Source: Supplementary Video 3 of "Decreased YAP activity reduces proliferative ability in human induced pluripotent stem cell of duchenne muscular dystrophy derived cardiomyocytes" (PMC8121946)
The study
The authors differentiate human induced pluripotent stem cells from a healthy control, a patient with a DMD gene deletion, and a genome-edited version of the patient line into cardiomyocytes, and examine YAP, proliferation and actin.

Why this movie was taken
It is part of the basic description of actin behaviour in control cells (healthy-donor line 201B7), filming cardiomyocytes and non-cardiomyocytes from the same iPSC source. Red is LifeAct-TagRFP, which labels filamentous actin. In the study, cardiomyocytes were recognised by a separate EGFP-TNNT2 marker, which is not visible in the frames shown; nothing printed says which of the two bright cells is which type. Live confocal imaging about 24 h after replating on glass, 1 µm Z-slices, one stack per minute; single panel. The printed clock runs from 0 to 60 min. Scale bar 20 µm.

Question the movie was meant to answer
How does actin move at the edges of cardiomyocytes and non-cardiomyocytes, and does it differ between them?

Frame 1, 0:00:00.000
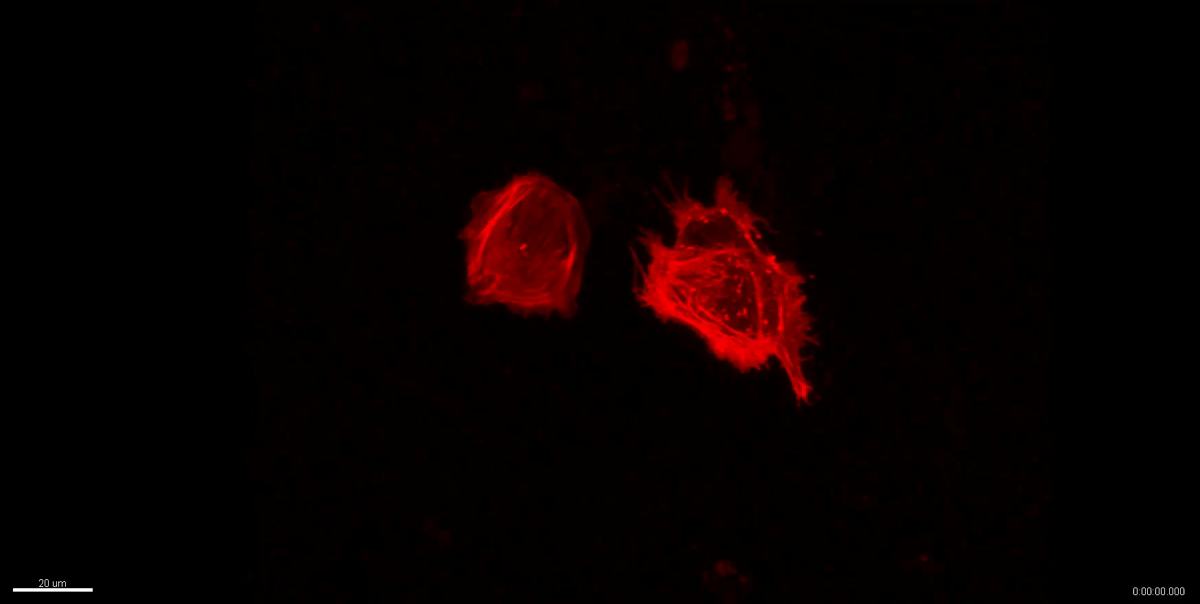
Two cells from the same healthy iPSC line, about a day after replating, are rebuilding their attachment to glass, and LifeAct shows the filamentous actin that does this work. In spreading cells generally, Arp2/3-branched networks push out lamellipodia, formin- or fascin-dependent parallel bundles make filopodia, and myosin II pulls on contractile bundles anchored at integrin adhesions. Cardiomyocytes also invest actin in sarcomeres. The movie asks whether cardiomyocytes and non-cardiomyocytes run their edges differently, over an hour in which edge actin can turn over many times.

At the start the two cells are organised differently. The rounder cell, about 30 by 36 µm, carries curved bundles just inside a mostly smooth margin, with only a thin, weakly labelled fringe beyond them, as expected where cortical tension contains the edge. Its angular neighbour has a dense actin rim bristling with fine spikes, crossing internal bundles, scattered actin puncta and a tapered process. The spikes could be filopodia or retraction fibres; only their motion will tell. The puncta may be endocytic sites, podosome-like adhesions or small dorsal protrusions.

No regular sarcomeric striations are resolved in either cell, although human iPSC-cardiomyocytes can have stress fibres at the front and sarcomeres in the body after 24 h of spreading (PMC6307863). TNNT2 is not shown, so I cannot assign identity. Another movie from this study, of a control cardiomyocyte, shows a spike-fringed cell crossed by bundles, so a spiky outline does not rule out a cardiomyocyte.

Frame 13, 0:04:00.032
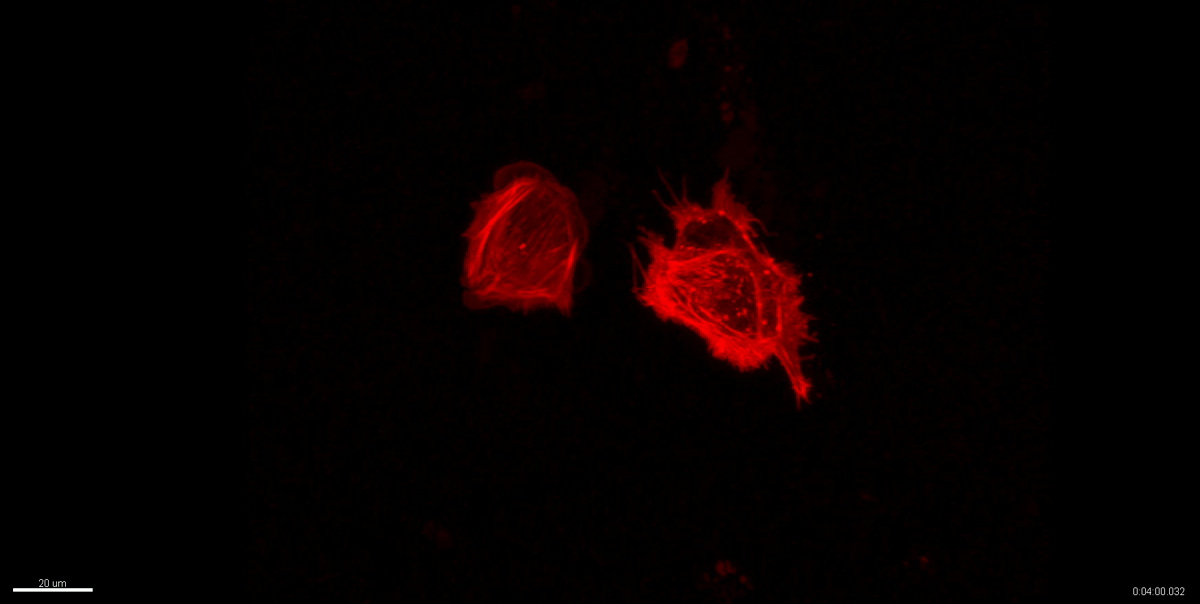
The rounder cell turns out to have the busier edge. It repeatedly pushes out thin, rounded, actin-poor lobes beyond its bundles, each a few micrometres deep and short-lived. One rises over its top by 1 min and has largely sunk back by 2 min. Another bulges along the flank facing the neighbour at 3 min, and by 4 min the top lobe has returned with a smaller one lower on that flank. These could be blebs, where myosin-driven pressure lifts membrane off the cortex before actin reassembles, or small Arp2/3-driven lamellipodia that ruffle back; one stack a minute cannot separate them.

The scaffold behind the lobes is slower. The long far-side bundle holds its place, but the bundle along the base creeps inward by roughly 1.5 µm in four minutes, as contraction or actin flow toward the cell centre would do.

The spiky cell keeps its long spikes and tapered process nearly in place while its outer rim draws in slightly, by just under 1 µm. That favours anchored retraction fibres or stable filopodia, and makes this cell the less protrusive of the two so far. Identity remains open.

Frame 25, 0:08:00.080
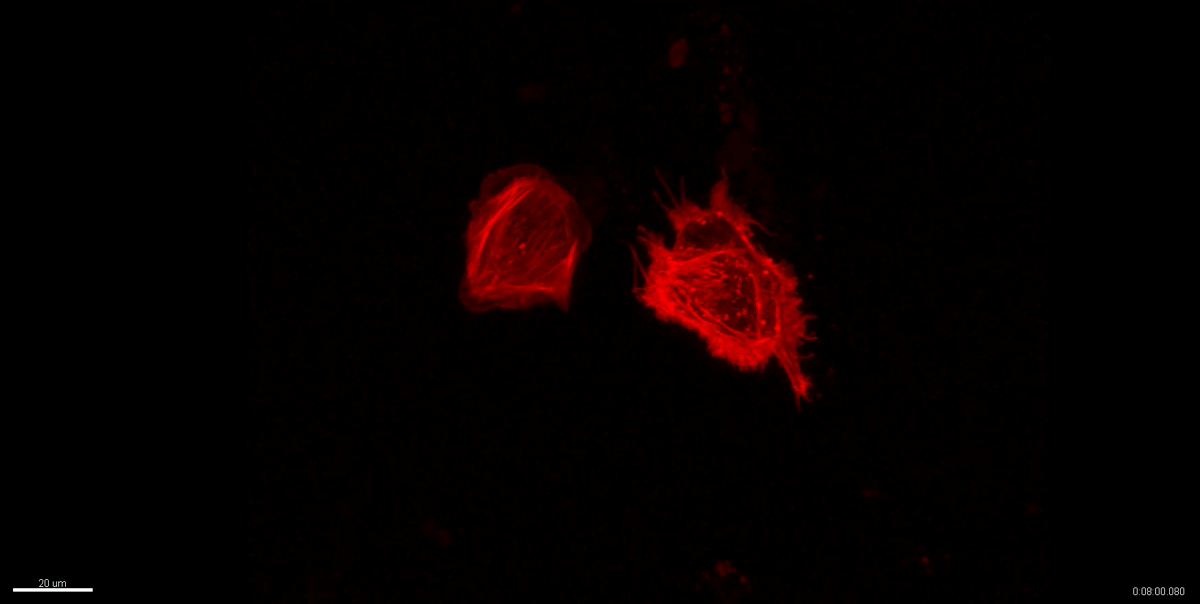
The rounder cell keeps moving its protrusive activity around its perimeter without gaining ground. The top lobe shrinks by 5 min, is gone at 6 and 7 min, then returns broader at 8 min. In the meantime the lower lobe facing the neighbour is withdrawn, a faint lobe bordered by a thin actin line appears higher on that flank at 6 min, and the opposite flank and base bulge at 7 min. By 8 min the far-flank lobe has gone while the upper inner flank bulges again.

Return to the same site suggests local cycles of extension and withdrawal, perhaps with lobes competing for membrane or pressure. The long far-side bundle holds its position, probably because adhesions anchor it, but the basal bundle moves a further 1.5 µm or so inward and the corner nearest the neighbour begins to follow, so part of the scaffold is contracting. Broad lobes with actin borders fit both ruffling lamellipodia and blebs rebuilding their cortex.

The spiky cell's spikes and process stay put while the rim between them continues to draw in by a fraction of a micrometre, which supports anchored fibres over active filopodia. Neither behaviour settles which cell is the cardiomyocyte.

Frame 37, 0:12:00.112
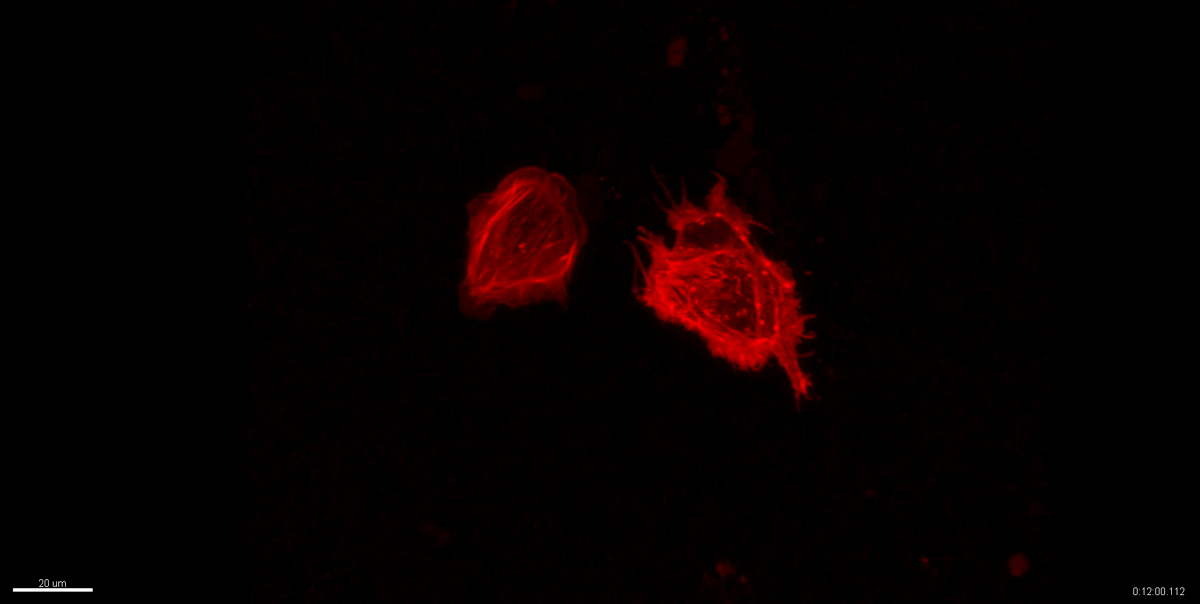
The rounder cell's edge now shows a rough rhythm. Its top lobe thins by 9 min, is gone at 10 min, and is back at 11 and 12 min. With the earlier returns near 1, 4 and 8 min, one site extends about every 3 to 4 min, though one stack a minute could miss faster cycles. While the top is withdrawn at 10 min, lobes swell on its far shoulder and along the flank facing the neighbour, which again fits sites sharing pressure or membrane.

By 12 min, thin actin arcs border the top and the inner shoulder. Cortex rebuilding inside a bleb would produce them, as would a lamellipodium folding back into a ruffle. The long far-side bundle holds, but the basal bundle has moved another 2 µm inward, a steady 0.4 to 0.5 µm per minute, and tilts because the end nearest the neighbour moves farthest. This looks like contraction pivoting about the far basal corner.

The spiky cell's main spikes and tapered process stay put, but its outer flank has drawn in by about 2 µm since the start. A rim that retreats while its spikes stay is what anchored fibres would leave. Cell identity remains open.

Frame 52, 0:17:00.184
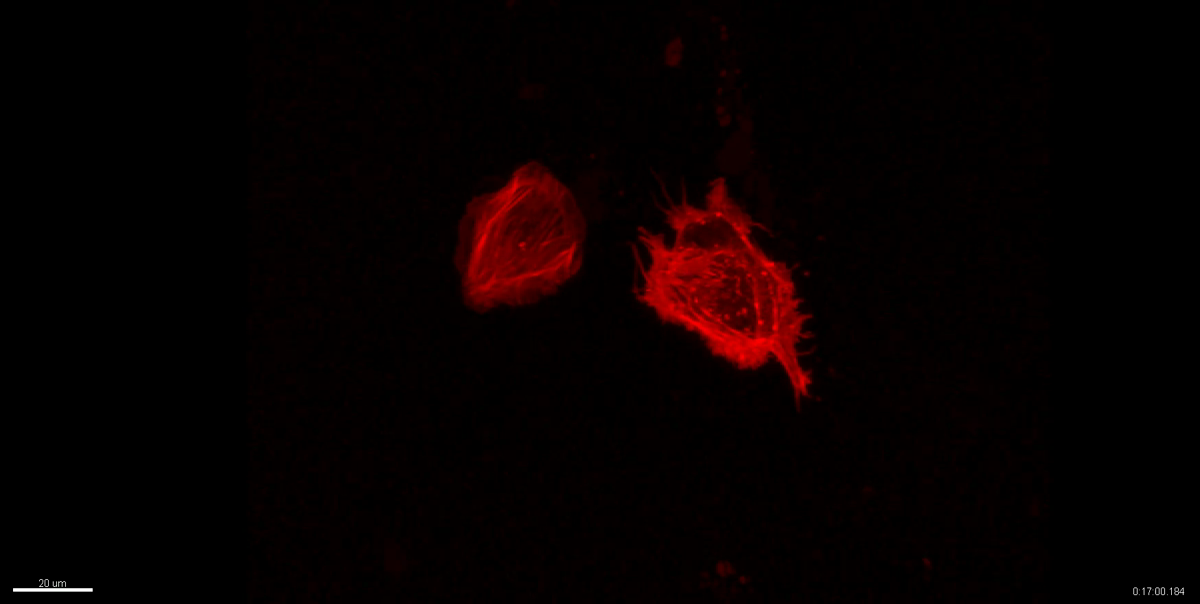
The rounder cell swings its base inward while its edge goes on cycling. The basal bundle has travelled about 5 µm toward the cell centre between 4 and 17 min at the end nearest the neighbour, and it now lies obliquely. The pointed corner there has rounded off, probably as an attachment let go under the tension of this bundle, while the long far-side bundle holds.

The edge also gives its clearest hint of blebbing. At 13 min a small, nearly circular lobe, outlined by a thin actin line, stands on the lower flank facing the neighbour, and it is gone by 14 min. A sphere rimmed by actin fits a bleb that has rebuilt its cortex better than a flat lamellipodium, though a curled ruffle remains possible.

Lobes elsewhere are broader: a dome over the top at 14 min sinks by 15 min, one fills the far basal corner at 16 min, and a wide one spreads along the far flank at 17 min. The top's return at 14 min, three minutes after its peak at 11 min, keeps to the rhythm I proposed.

The spiky cell's spikes and process barely change. Several of its puncta seem to persist, making brief endocytic sites less likely.

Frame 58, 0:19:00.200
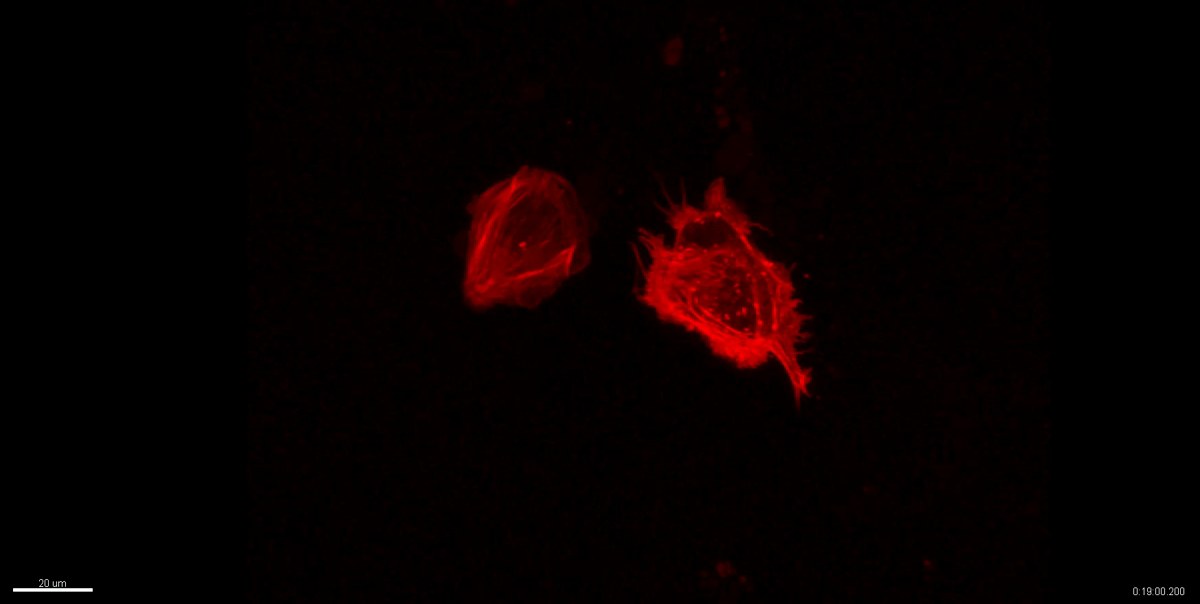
The rounder cell redistributes its protrusions again within two minutes, while the scaffold behind them stays anchored. By 18 min the broad far-flank lobe has largely drawn in, and thin-walled domes stand on both upper shoulders. By 19 min the far-shoulder dome has sunk, fine actin arcs line the inner shoulder, and new lobes swell on the lower inner flank and at the base.

The shift from far flank to shoulder to inner flank resembles the circus movements of some blebbing cells, where a bleb travels around the cortex. However, two domes at once argue against a single travelling lobe, and one-minute sampling could make separate lobes look like movement. The arcs probably mark cortex reassembling under lifted membrane, though folded lamellipodia would also fit.

The long far-side bundle persists, so force-bearing actin outlasts the edge cycles. The spiky cell's spikes and process hold, and its main puncta keep their pattern, favouring adhesion-like or other stable structures over brief endocytic sites.

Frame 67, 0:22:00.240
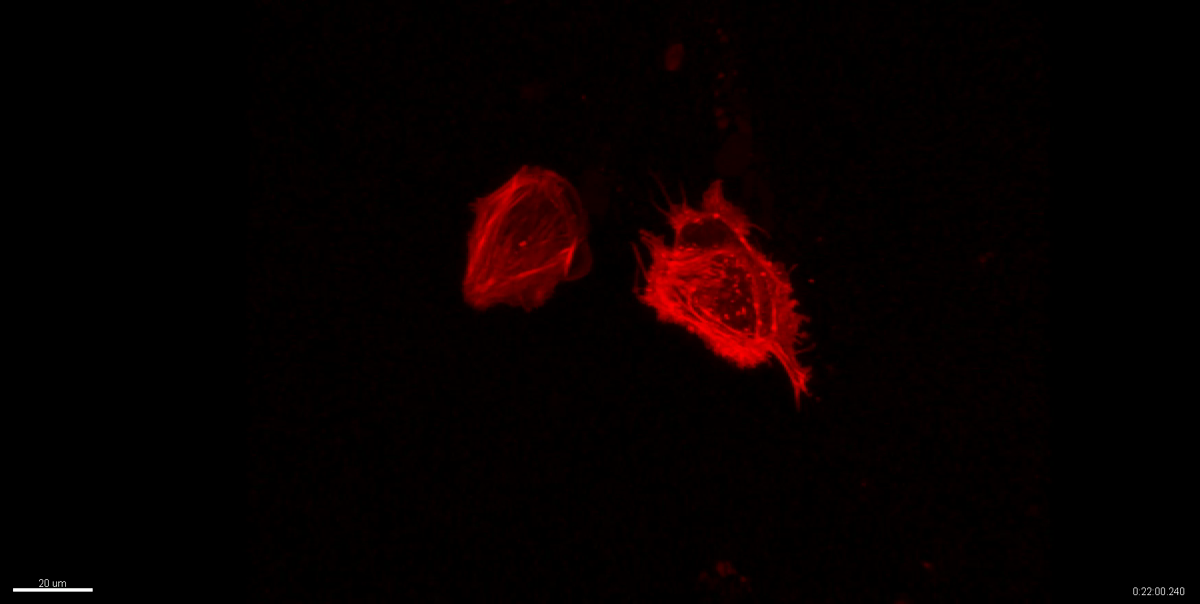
The rounder cell keeps cycling its edge, with each lobe extending and withdrawing within about a minute. At 20 min the lower inner-flank lobe has drawn in, while a thin-walled dome stands over the top and a smaller one on the far flank. By 21 min both have sunk and a broad lobe fills the base near the inner side. At 22 min that lobe has shrunk, and an actin-rimmed one stands again on the lower inner flank.

This sequence reaches the inner flank by way of the base, whereas the preceding one seemed to pass over the top. A circus movement with a fixed direction is therefore unlikely. Repeated lobes on the lower inner flank (4, 9, 13, 16, 19 and 22 min), beside the end of a bright bundle, instead suggest a preferred site that fires every three to five minutes, perhaps where the cortex holds membrane weakly and must be rebuilt before the next lobe. In blebbing cells, expansion takes about 10 to 30 s and retraction 1 to 2 min (PMC4632591), which would fit such cycles; ruffles remain possible.

The long far-side bundle persists, and the spiky cell's spikes and process scarcely move, so the contrast in edge dynamics holds.

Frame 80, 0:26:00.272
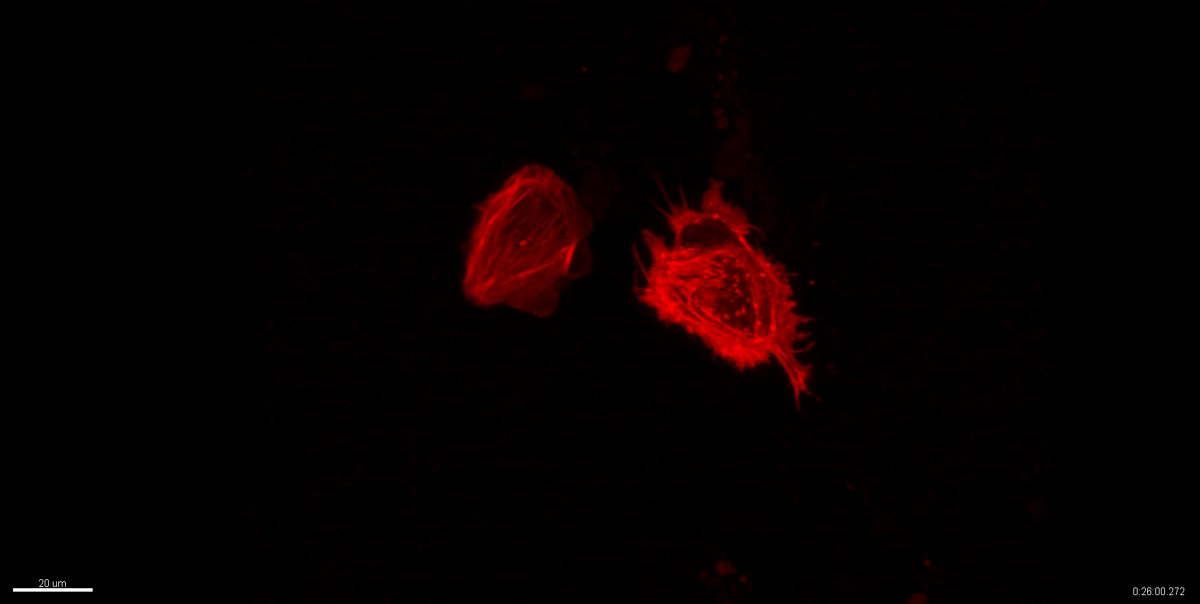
The rounder cell raises several lobes at once, so protrusion at one site does not suppress it elsewhere. This weakens my idea that lobes compete strongly for pressure or membrane. By 23 min the lower inner-flank lobe has withdrawn, while thin lobes stand over the top, on the far flank and higher on the inner flank. At 24 min the top has sunk and the far-flank lobe sits nearer the base, having either slid along or been replaced.

At 25 min a dome returns over the top and far shoulder as the base swells. By 26 min the top is withdrawn, the lower inner flank has bulged again, supporting a preferred site there, and the basal lobe has extended into an angular sheet. Lobes therefore do not all turn over within a minute, as I had suggested. A straight-sided, growing lobe fits a lamellipodium partly held by adhesions better than a pressure-driven bleb, so both types may coexist.

Its main bundles and the spiky cell's rim and spikes hold.

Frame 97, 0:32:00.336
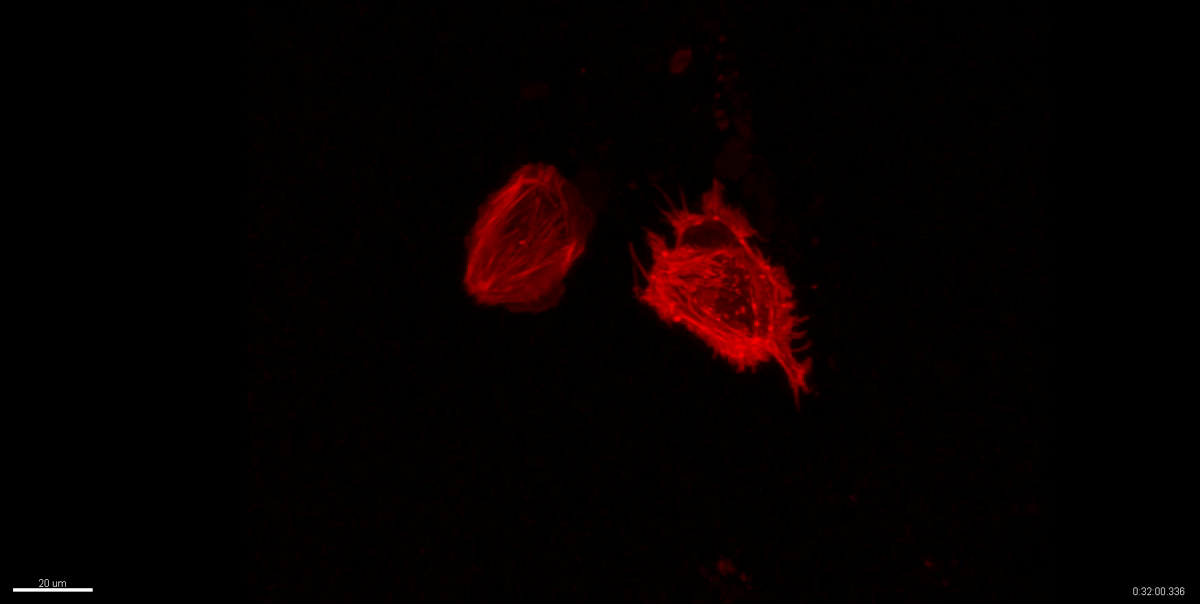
The rounder cell goes on extending and withdrawing its edge without spreading, and its angular basal sheet does not take hold. By 27 min that sheet has drawn back to a shorter, rounded lobe, and it shrinks further by 28 min. This weakens my suggestion that adhesions held it; any contacts it made were probably too weak or immature to resist retraction.

The lower inner-flank lobe also withdraws by 27 min. A thin-walled dome covers the top and far shoulder at 28 min, then a rounded lobe edged with actin stands on the far flank at 29 min and draws in by 30 min as the top extends again. The lower inner flank, a preferred site, bulges at 31 min and subsides by 32 min, when a broad, faint fringe lies along the upper inner flank. No fixed direction of travel emerges, and blebs and ruffles remain possible.

The main bundles persist, as do the spiky cell's rim, process and main spikes, so its actin edge remains the steadier one.

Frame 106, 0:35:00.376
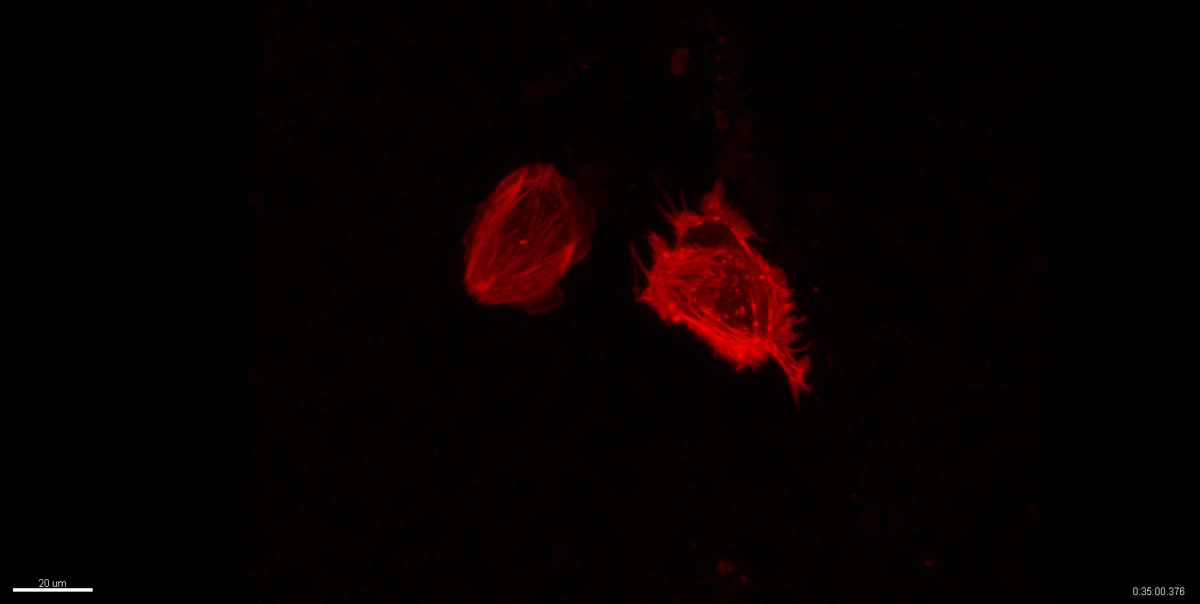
The rounder cell turns its edge over at different rates in different places. At the base near the inner side, a lobe stays extended from 32 to 35 min and narrows into a smaller, uneven protrusion. Over the top and far shoulder, by contrast, a thin-walled dome outlined by faint actin appears at 34 min and has sunk by 35 min. The upper inner-flank fringe narrows at 33 and 34 min, then bulges again in scalloped lobes by 35 min.

The fast, smooth dome would suit a bleb whose cortex reassembles and pulls it back. The longer-lived, reshaping basal lobe more readily suits a branched-actin lamellipodium, perhaps with brief adhesions, although membrane could also be withdrawing and refilling there between stacks. This keeps a mixture of both types plausible.

Behind the edge, the long far-side bundle stops looking like a single cable: between 32 and 35 min it spreads into a paler band, from about 3 to 5.5 µm wide at mid-height. Either its filaments are splaying apart or parallel bundles are filling in beside it. The spiky cell keeps its main spikes, process and most puncta in place.

